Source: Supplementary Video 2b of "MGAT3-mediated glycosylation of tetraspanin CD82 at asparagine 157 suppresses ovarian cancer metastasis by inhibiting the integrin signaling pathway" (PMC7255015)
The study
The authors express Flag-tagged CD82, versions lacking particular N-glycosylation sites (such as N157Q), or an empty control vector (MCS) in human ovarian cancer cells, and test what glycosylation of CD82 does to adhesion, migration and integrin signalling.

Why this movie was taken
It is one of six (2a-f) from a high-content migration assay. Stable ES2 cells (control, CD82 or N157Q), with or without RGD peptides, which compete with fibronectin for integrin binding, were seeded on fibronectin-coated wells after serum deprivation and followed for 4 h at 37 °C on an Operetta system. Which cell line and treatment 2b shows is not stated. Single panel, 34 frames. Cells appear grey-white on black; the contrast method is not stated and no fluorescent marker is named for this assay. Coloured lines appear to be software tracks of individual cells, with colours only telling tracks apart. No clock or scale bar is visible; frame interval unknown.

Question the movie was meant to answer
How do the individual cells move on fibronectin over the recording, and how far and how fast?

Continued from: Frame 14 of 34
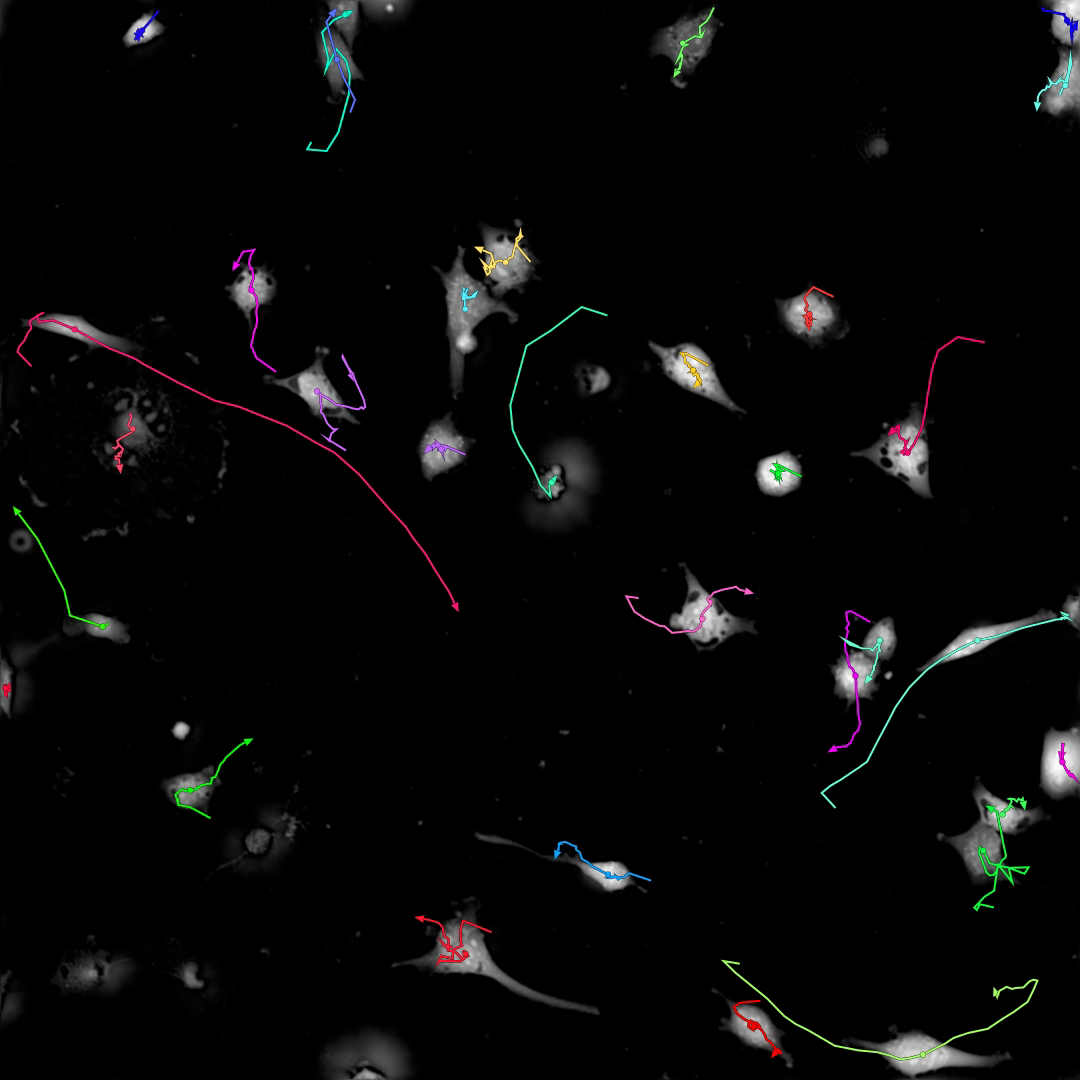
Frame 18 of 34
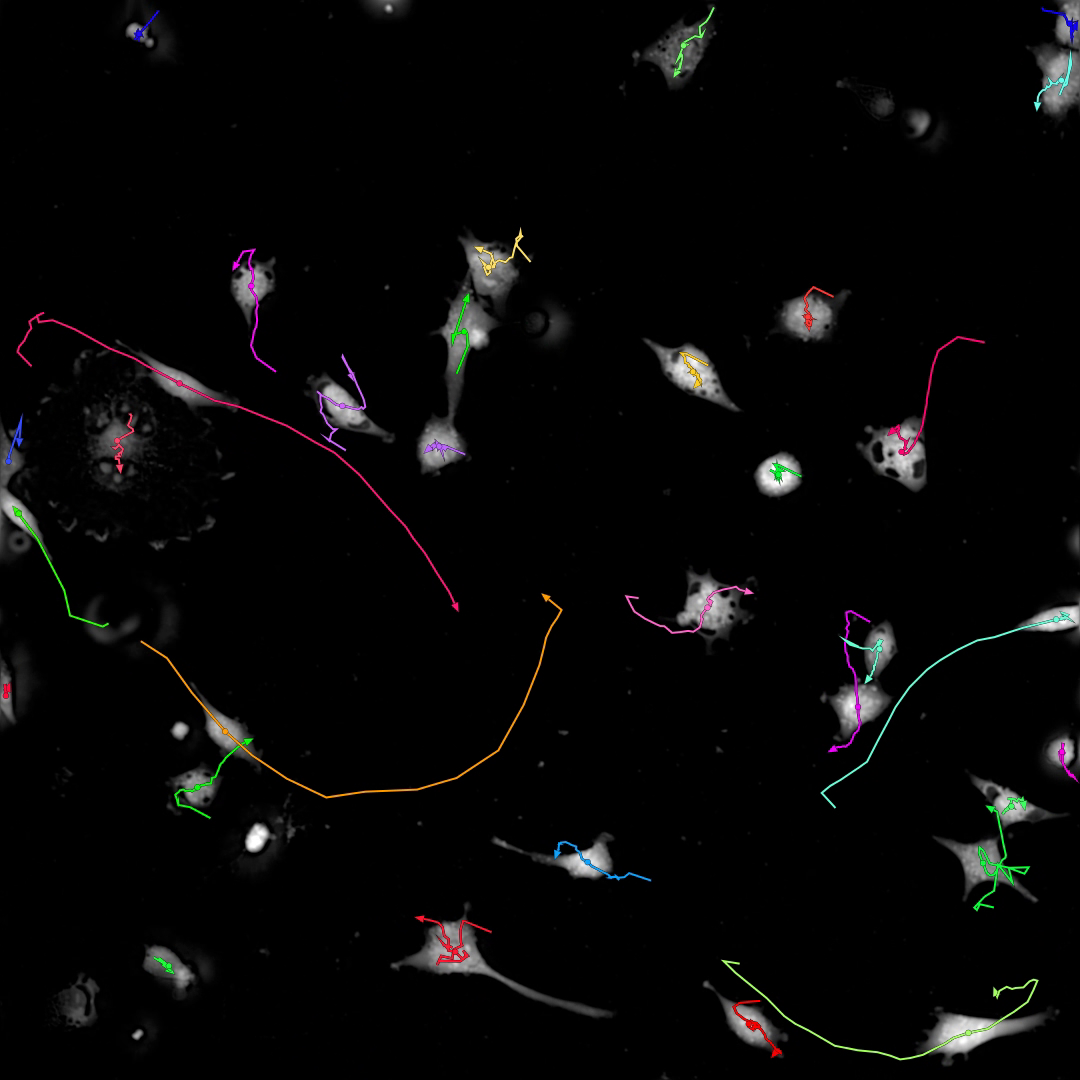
The fast spindle left of centre has very probably divided. Two similar-sized cells appeared on either side of the place where it had rounded, joined by a thin bridge between their tips, then became spindles and left in opposite directions. Each carries about half of the mother's optical signal and together they match it, which an incoming neighbour would not explain; only the cleavage itself was missed between frames. Both daughters were crawling within a frame of parting, so polarity and grip return quickly after division.

The left-edge spindle widens into a ragged fan, then narrows again as it glides along and partly over the margin of the very flat cell, which stays put. Repeated front spreading and rear retraction probably drive this run.

The right vacuolated cell withdraws its sideways arm without turning, so that protrusion did not predict direction.

Detachment continues: the ragged remnant above the centre vanishes, and a compact upper-left cell blebs and breaks into small bright bodies, probably dying. Two lower-left bodies switch between faint and bright from one frame to the next without leaving their places, so they are probably rounded, poorly attached cells or remnants whose contrast is unstable, not cells recovering.

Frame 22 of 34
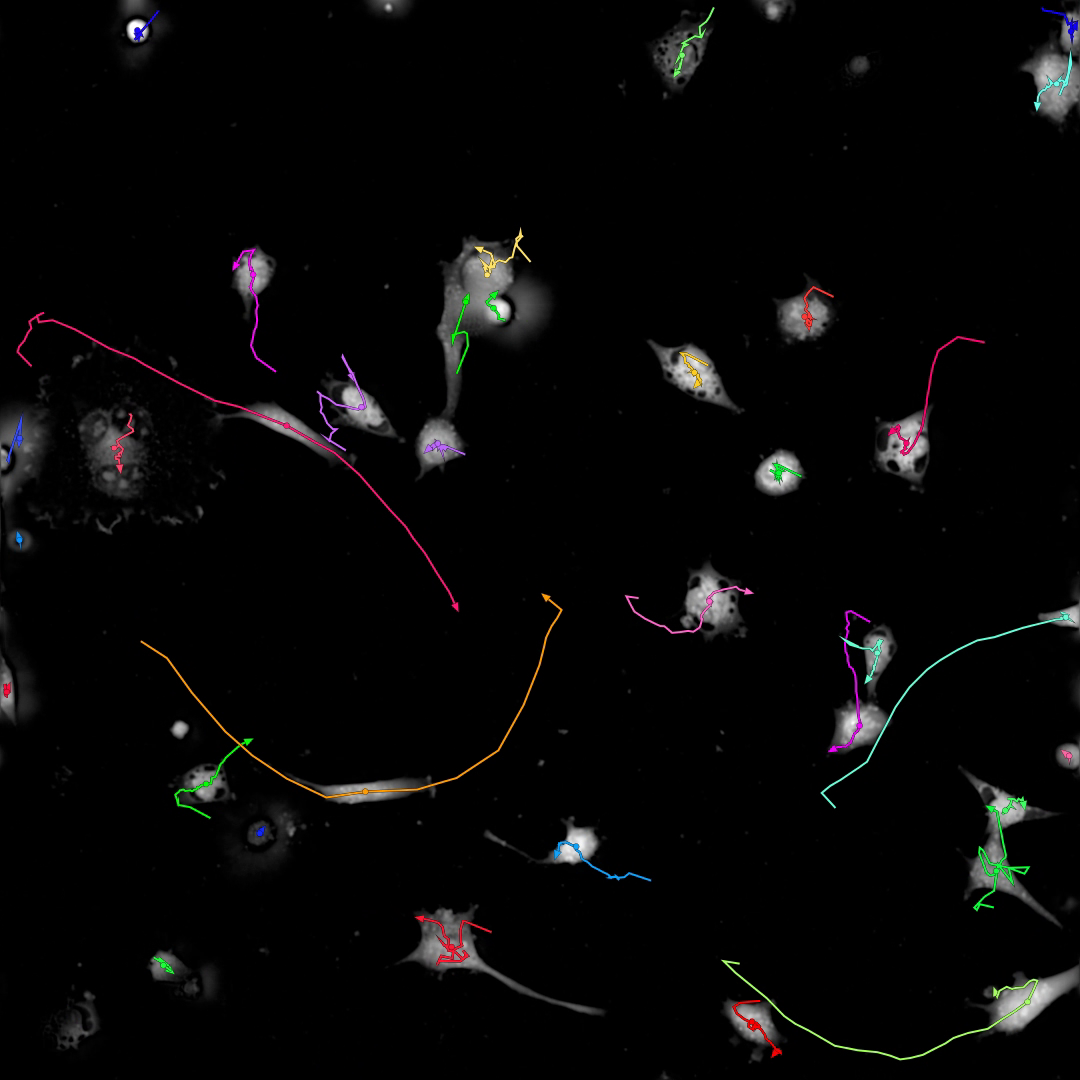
The most motile cells are now sustaining long runs by steering a single front, while most others only reshape in place. The daughter spindle still in view bends as its leading end extends along a new heading, with its body briefly wedge-shaped, then straightens into a slim spindle on that axis after travelling more than a body length. It keeps the pace its mother had before rounding, roughly half a spindle length per frame. New front adhesions probably set the direction, and myosin contraction pulls the rear into line. Its sister has left the field. The spindle that skirted the flat cell now glides off its rim, trailing a tapered tail, so it did not need that edge for guidance.

Near the bottom, a cell with a long thin process has drawn its body into a bright, compact mass that creeps toward the base of that process, which is therefore more likely an anchored leading process than a tail.

The lower-left bodies keep switching between bright and faint in place, so their brightness says little about attachment or recovery. The right spindle is slipping out through the field edge, so its measured run is cut short; the bottom-right one has pushed its front arm past the edge while its body stays in view.

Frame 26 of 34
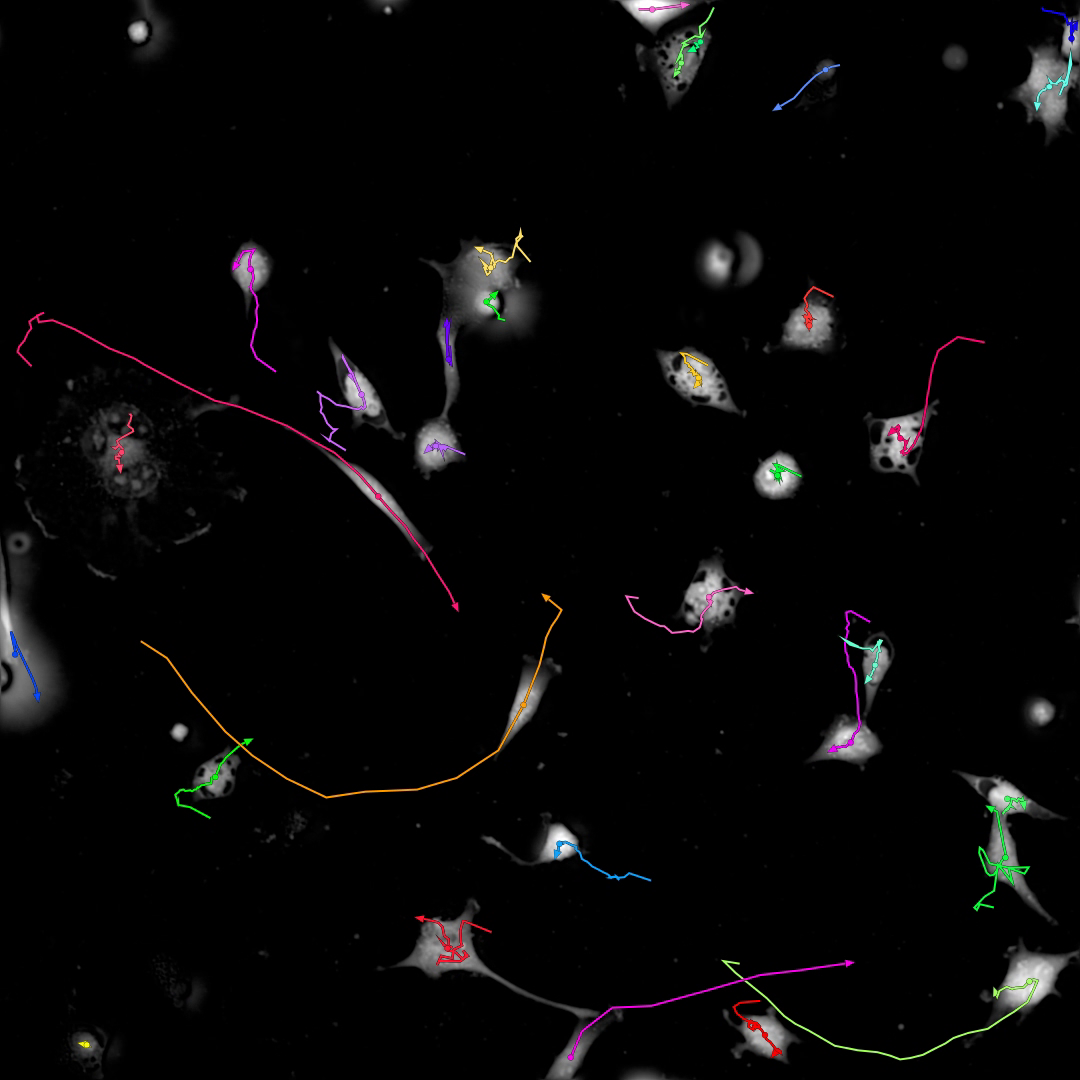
The most motile cells are turning without stopping. The daughter spindle swings its front from sideways to steeply upward while covering about twice its own length, and the spindle that left the flat cell curves smoothly past a vacuolated neighbour at a little over half that pace. Probably each front keeps adding adhesions on one side while the rear releases. The flat cell's rim shows shifting bright arcs, likely ruffles, without net travel: edge activity alone does not move a cell.

Near the bottom, the compact cell creeps a little further toward its thin process and then halts. The bottom-right runner stops short of leaving: it withdraws its arm from the field edge and re-spreads almost in place, so its run ends by loss of polarity, not by exit.

A new spindle enters from below, its front meeting a neighbour's long process. At lower left, two weak bodies vanish, while blurred round bodies appear elsewhere, one for a single frame, probably loose cells drifting above the fibronectin rather than migrating.

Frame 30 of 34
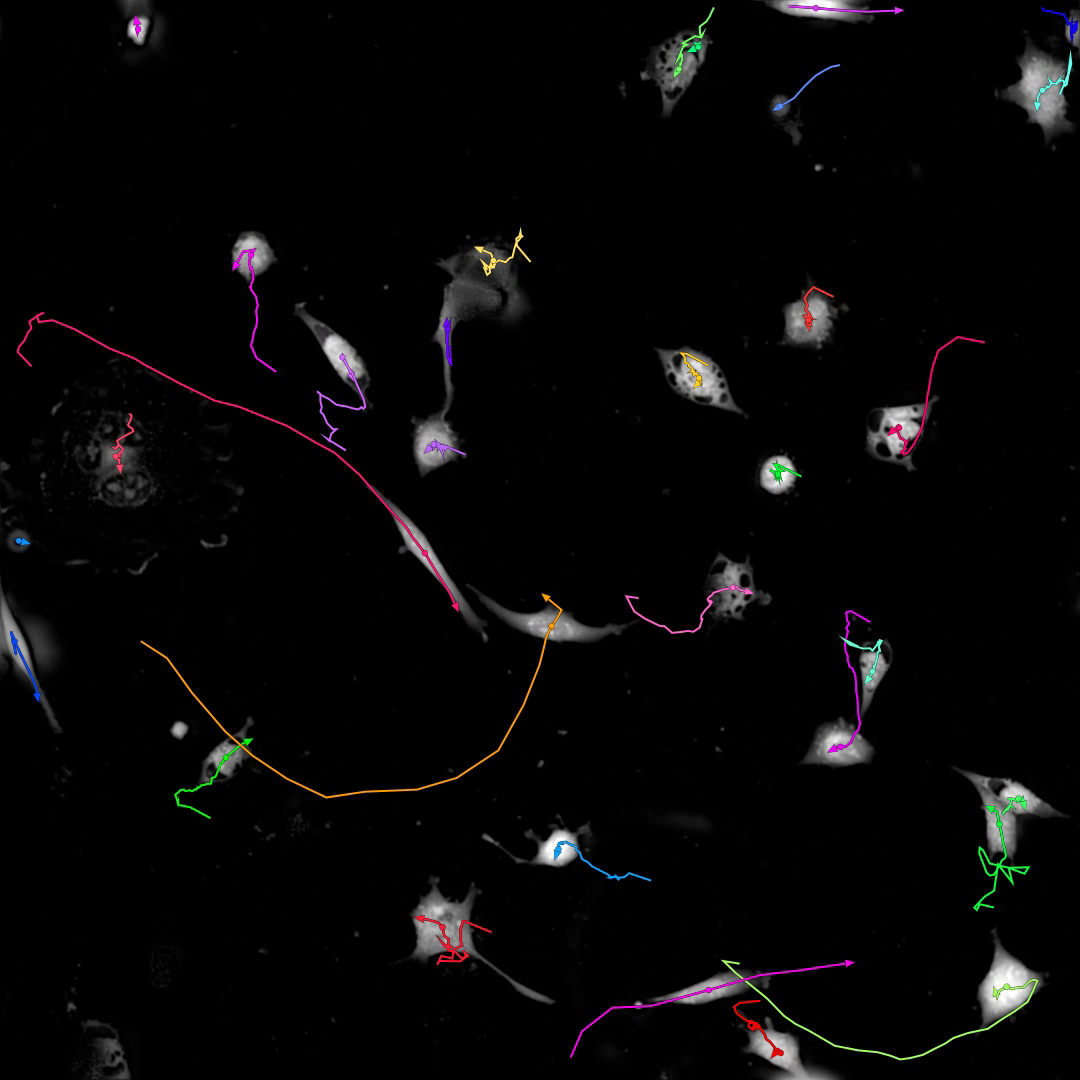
Persistent runs are now being redirected by competing fronts and by contact. The daughter spindle splits its leading end into two opposed arms, becomes triangular as its rear withdraws, and ends as a crescent stretched across its former path. Its body slows to about a quarter of its earlier pace as the arms lengthen, so adhesions at both ends are probably pulling against each other. One arm nears the spindle that left the flat cell, but the fork formed before the tips were close, so contact need not have started it. That neighbour keeps gliding.

Near the bottom, the newcomer that met a neighbour's long process broadens, swings its heading by about 50 degrees and leaves as a slim spindle. Its rear stays joined to the process tip for about three frames while its front already leads away, then the two part and the process shortens. Contact repulsion could steer such a turn, but the lingering join argues for some adhesion between the cells, and one encounter cannot decide.

Above the centre, a small spindle reverses along its axis, shortening its old lower end. At right, the lower of two touching cells draws up its long tail toward its partner. A bright round body lying on a flat cell dims within one frame to a faint disc in the same place, so it has changed height or thickness, perhaps lifting off or dying, rather than crawled away.

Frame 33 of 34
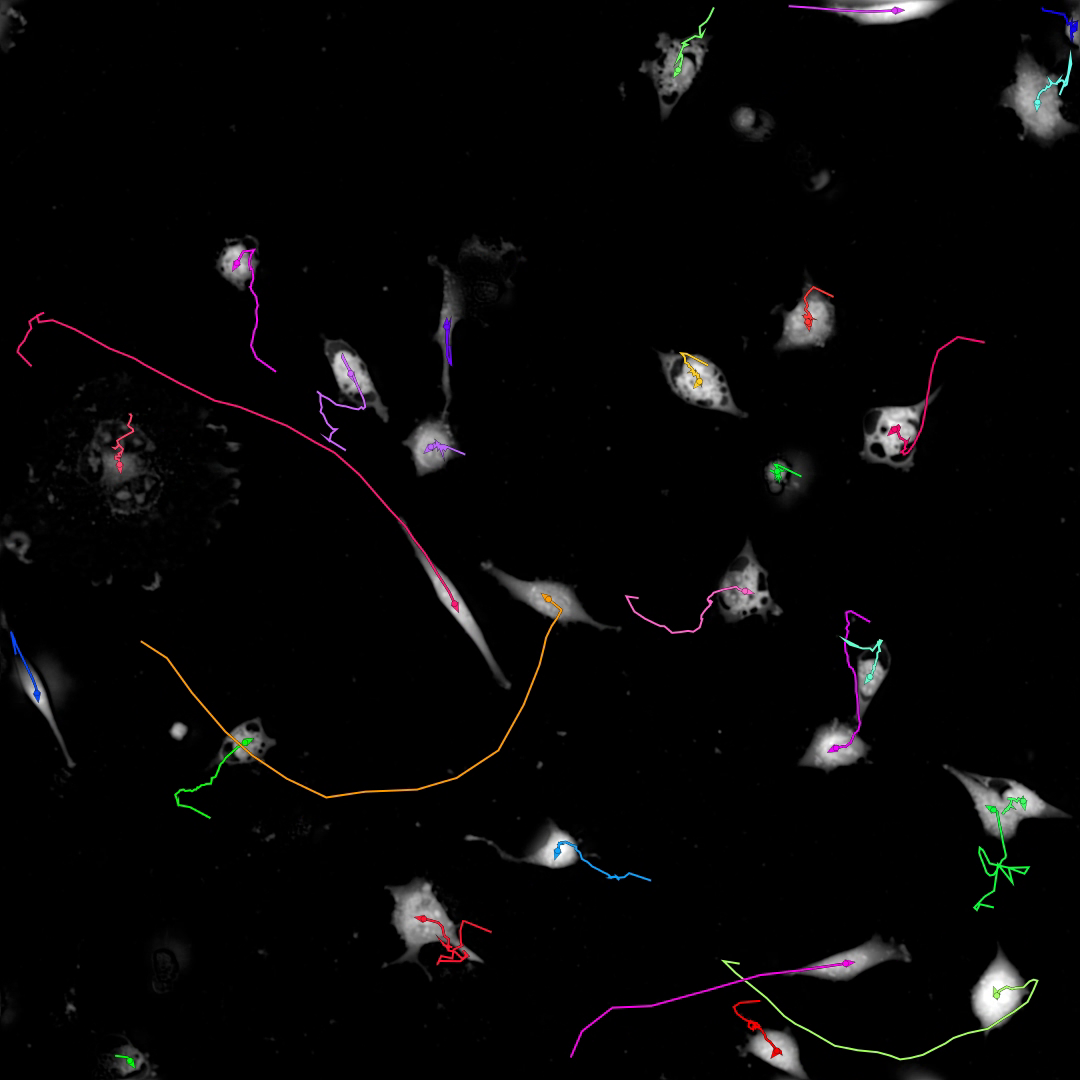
The presumed division-born spindle has resolved its tug-of-war by dropping one front and making another. Its arm nearest the gliding spindle pulled in first, the body rounded forward with short ragged protrusions, and a new arm then grew up and to the left, leaving the opposite arm as a tail. Because the new arm again points toward that neighbour, lasting contact repulsion looks unlikely.

Rear release is visible near the bottom: the cell with the long process edges away from it, and the process then collapses into the body within about two frames, probably as its adhesions give way under myosin tension. The newcomer crawls off quickly behind a widening, fringed front. The small spindle above the centre reverses yet again, withdrawing its upper tail before extending its lower end.

At lower right, the touching pair has drawn into one outline. A bright sphere right of centre abruptly dims to a small, haloed body, and the fan-shaped cell fades to a thin remnant, probably further detachment or death.

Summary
ES2 cells crawl on fibronectin by coupling front protrusion and grip to contraction and rear release. The last frame repeats frame 33, so if the images span 4 h evenly the interval is about 7.5 min. In frames 1-6, round cells spread and polarized, and a spindle left of centre advanced once its held tail shortened. Between frames 4 and 15, several cells rounded for about two frames and then spread. The fast spindle very probably divided (frames 12-15), a lower-right cell and the left-edge cell probably did, and one of the upper pair may have. Others blebbed, collapsed or faded, probably detaching or dying. One daughter then ran in a wide arc, steering with a single front (frames 15-26). Opposed arms stalled it around frame 30, before it re-formed one front by frame 33. The left-edge spindle crossed the flat cell's margin and glided on beyond it. Many compact or vacuolated cells only reshaped. Integrins, actin and myosin are the likely machinery, but none was labelled, and the movie cannot reveal the roles of CD82 or RGD.

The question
Partly answered: movement is clear, but absolute speed is not. The cells move individually and very unevenly. The daughter's path covered about five spindle lengths between frames 18 and 33, at roughly half a length per frame until frame 26, the same pace as its mother. The left-edge spindle travelled about three lengths from frame 14 to 33, at a little over half that pace but very persistently. The bottom-right cell ran until about frame 23, then stayed almost in place. Many compact cells moved less than one diameter. The shared first jog (frames 1-2) is stage shift, and divisions, drifting cells, broken tracks and field exits distort totals. Without scale, confirmed interval or condition, neither micrometres per hour nor a treatment effect can be stated.

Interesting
1. Vacuoles enlarge in several slow cells: the right-hand cell has small spots in frame 1 and large ones from about frame 16, as it stops travelling; the fast spindles show few. Dark spots fill roughly 4% of cell area early and 6-9% late here, but no more than about 2% in companion movie 2a, whose condition is also unstated. Swollen macropinosomes or endolysosomes could reflect stress or altered integrin trafficking. Enlargement is fairly certain, its cause and link to speed are not. Test with dextran uptake, LAMP1 and labelled integrin, and PIKfyve inhibition.

2. Fast migration resumes within a frame or two of division. The two spindles of frame 15 flank the rounding site, share a thin bridge, and each carry about half the mother's signal. High confidence for this division, moderate for those at lower right and the left edge; interphase cells losing adhesion can round in a similar way (PMC10165398). Two frames of rounding would be only about 15 min, brief for a human mitosis, so the true interval may be longer. Test with H2B and membrane labels and recorded time stamps.

3. The very flat cell ruffles throughout without net travel. Three round bodies near its centre, each with a rim and bright internal spots like nucleoli, make it probably a multinucleate giant cell, a type known in tumour cell lines (PMC5923373), whose protrusions are uncoupled from traction. Stasis is certain, multinucleation likely, the traction idea a guess. Test with DNA and paxillin labels plus traction microscopy.

